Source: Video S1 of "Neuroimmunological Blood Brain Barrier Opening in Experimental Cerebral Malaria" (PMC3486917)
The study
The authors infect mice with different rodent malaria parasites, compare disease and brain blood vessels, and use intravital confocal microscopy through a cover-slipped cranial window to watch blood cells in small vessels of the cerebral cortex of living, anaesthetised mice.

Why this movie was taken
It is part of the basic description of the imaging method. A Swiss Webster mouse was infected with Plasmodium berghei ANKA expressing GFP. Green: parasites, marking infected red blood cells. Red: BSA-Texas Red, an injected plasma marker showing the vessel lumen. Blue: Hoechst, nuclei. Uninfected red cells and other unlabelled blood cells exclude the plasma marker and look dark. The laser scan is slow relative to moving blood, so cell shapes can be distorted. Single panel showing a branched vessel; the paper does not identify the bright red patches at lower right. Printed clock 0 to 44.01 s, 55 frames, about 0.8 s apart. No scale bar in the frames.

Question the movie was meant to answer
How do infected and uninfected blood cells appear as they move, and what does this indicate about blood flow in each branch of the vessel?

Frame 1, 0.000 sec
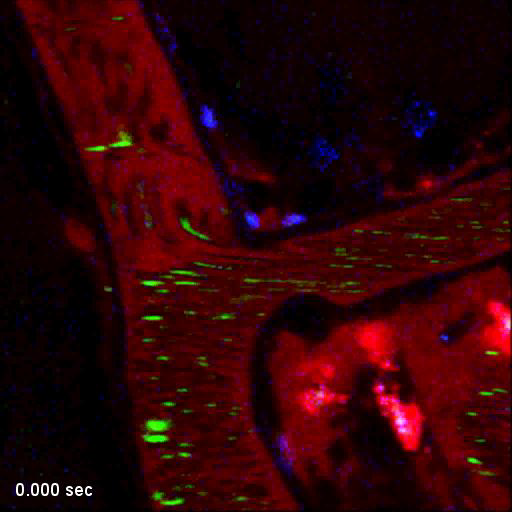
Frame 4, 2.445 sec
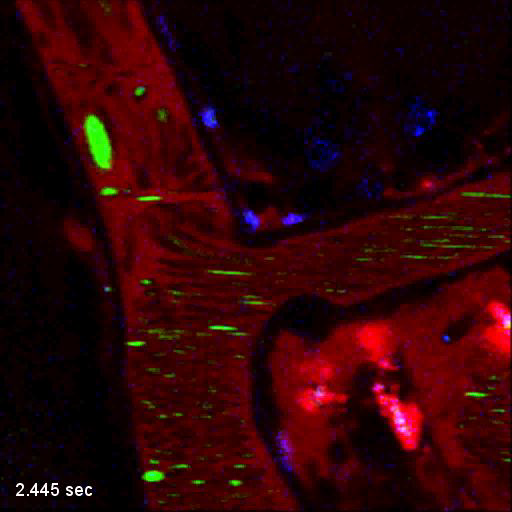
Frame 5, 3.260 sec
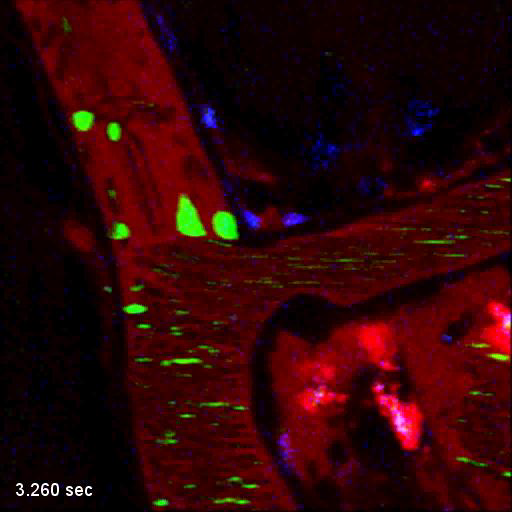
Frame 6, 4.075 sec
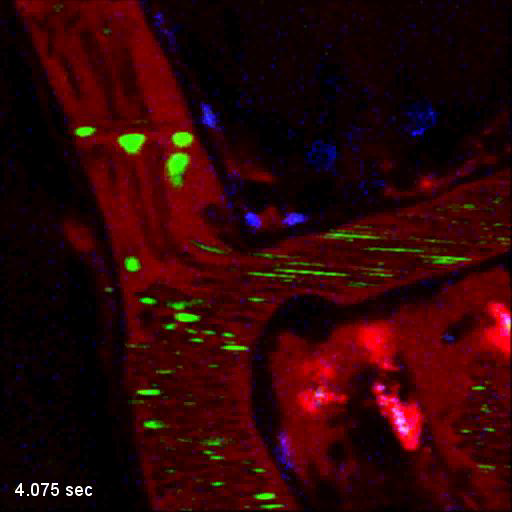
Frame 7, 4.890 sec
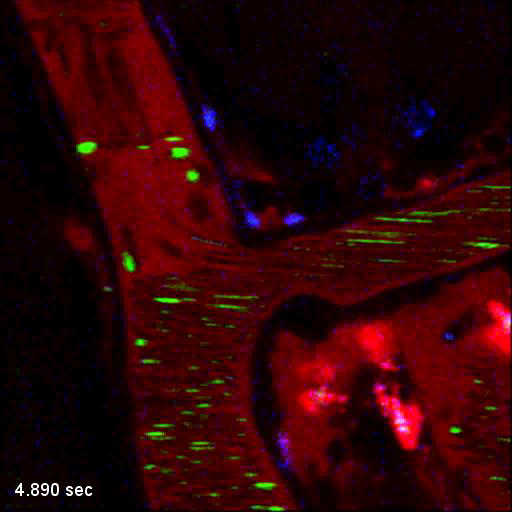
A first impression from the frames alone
Slow branch rocks with near-zero average flow, and may be a pial collateral or a poorly draining venule. Seen: transverse breaks cross the upper lumen about a quarter of a scan apart throughout. Infected and uninfected cells flatten at a break and look round or stretched between breaks, while the neighbouring trunk and right-hand branch always give thin dashes and fine striations. Wall nuclei show no matching jog. Inference: blood creeps toward the junction and is jerked back at roughly cardiac rate, with little average transport. Established: leptomeningeal arteriolar collaterals can carry very slow or reversing flow where two supplies oppose, and raised intracranial pressure can make venous flow pulsatile. Either could explain a cell-poor oscillating segment beside a fast one, as could an upstream plug. If it is common in infected mice, it would mark failing perfusion before complete arrest. The backward sense depends on the assumed downward scan.

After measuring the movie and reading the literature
Blood kicks back each pulse in slow branch
In a brain vessel branch of one malaria-infected mouse, blood that the paper calls simply slower actually moves one way and is kicked back about four or five times a second, and the same signature appears in a second vessel the paper labels as having normal flow; whether the disease causes it is untested.

Two limits come first. No uninfected or ECG-gated recording is available, so the link to malaria or to the heartbeat cannot be tested here. And the claim of near-zero average flow holds only for some cells near the left wall: away from it, 31 of 97 cells have a partner at nearly the same place one frame later, but only 17 of 96 after two frames, no more than chance.

What is firmly seen is a reversal within each cycle. The upper lumen breaks every 135 rows, about 0.215 s if flyback is negligible. Over 133 infected-cell images, those at breaks are about three times flatter than those between, while surrounding nuclei stay put. A moving cell scanned line by line is sheared according to its sideways direction. About 47 of 56 flat cells lean up-right and about 20 of 23 long cells lean down-right. I simulated the scan: reversing flow gives 98% of flat cells up-right, forward-only pulses give 2%, and steady flow gives none that are flat. The 9 contrary flat cells remain unexplained. Absolute direction still depends on a downward scan.

Some wall-side cells stay for seconds: 25 of 34 are matched in the next frame and 14 of 34 four frames later, above chance, but not at eight frames. Four of 78 tracks last four frames or more; the longest stays within 35 rows for 12 s. Another wall track drifts steadily. The fair summary is reversal plus slow, uneven exchange.

The reversal signature recurs in one of five other movies. In Video S5's large vessel, breaks recur at 69 rows with twice the frame time, the same 0.22 s, and about 26 of 30 flat cells lean against the rest. Cell retention there is not above chance. Figure 4B marks this vessel as normal flow; Figure S1A calls ours slower. The period test in Video S7 was negative.

The cause is inference. A branch with poor through-flow could fill and empty with the pulse of its fast neighbour, whose red texture varies weakly at the same phase. The suggested pial collateral is disfavoured: published collaterals rock 1-10 times a minute, and pial vessels were excluded. A poorly draining venule fits the later venous-efflux model, but vessel type is unknown, and anaesthesia or window pressure could contribute.

What is left as new is narrow: two vessels, called slower or normal, whose blood reverses several times a second. Fast line scans with ECG in infected and uninfected mice would decide its meaning.

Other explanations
Steady slow one-way flow: gives no flat cells in simulation and no periodic breaks; 0.02. Pulsatile, always forward: predicts flat cells leaning the other way (2% versus 84% seen); 0.08; the 9 of 56 contrary cells fit it or noise. Sample movement: blood moves tens of rows, tissue a fraction of a pixel; 0.02. Scan fault: rejected since the period scales with scan time in S5; 0.01. Reversal plus a modest net drift toward the junction, with mid-lumen cells exchanged within about 1.6 s: fits a check best, and is the narrowed reading; about 0.55. As anatomical cause: balanced pial collateral 0.15 (published rate 1-10 per minute, a check, and authors excluded pial vessels); venule with raised downstream or intracranial pressure 0.25; window pressure, anaesthesia or normal local haemodynamics 0.2, not excluded.

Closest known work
Nearest opened: PMC6695737, uninfected anaesthetised mice: arteriolar collaterals have no flow or to-and-fro flow averaging zero at 1-10 per minute; it also cites reversals within each cardiac cycle in part of the stream near large-artery bifurcations. Same: reversing flow in a brain vessel. Different: rate (4-6 per second here), vessel type unknown, infected mouse. PMC4222339 (passages): venous-efflux and intracranial-pressure model of this disease; no rocking found. PMC4256476 (passages), PMC5131904 (passages), PMC4102563 (word search without match): no rocking flow found. Not opened, abstracts only: PMC10944460, PMC12822393. Left as new: heartbeat-rate reversal in two vessels of this malaria paper described there only as slower or normal.

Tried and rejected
Against my reading: off-wall retention falls to null by two frames and wall retention by eight; S5 retention is not above null at 1, 2 or 3 frames; red-pattern persistence is only 0.19 versus 0.13 in the trunk; a wall track drifts 119 rows in frames 5-12; wall-cell phase plot is scattered; trunk dash height has no clear phase effect; S7 period is not above null, so its mixed streak tilt is dropped. Phase estimates per frame are noisy. Right-branch and trunk streak tilts were too small to settle flow direction. Rejected as causes: tissue jog, repeated frames, scan fault, forward-only pulses.

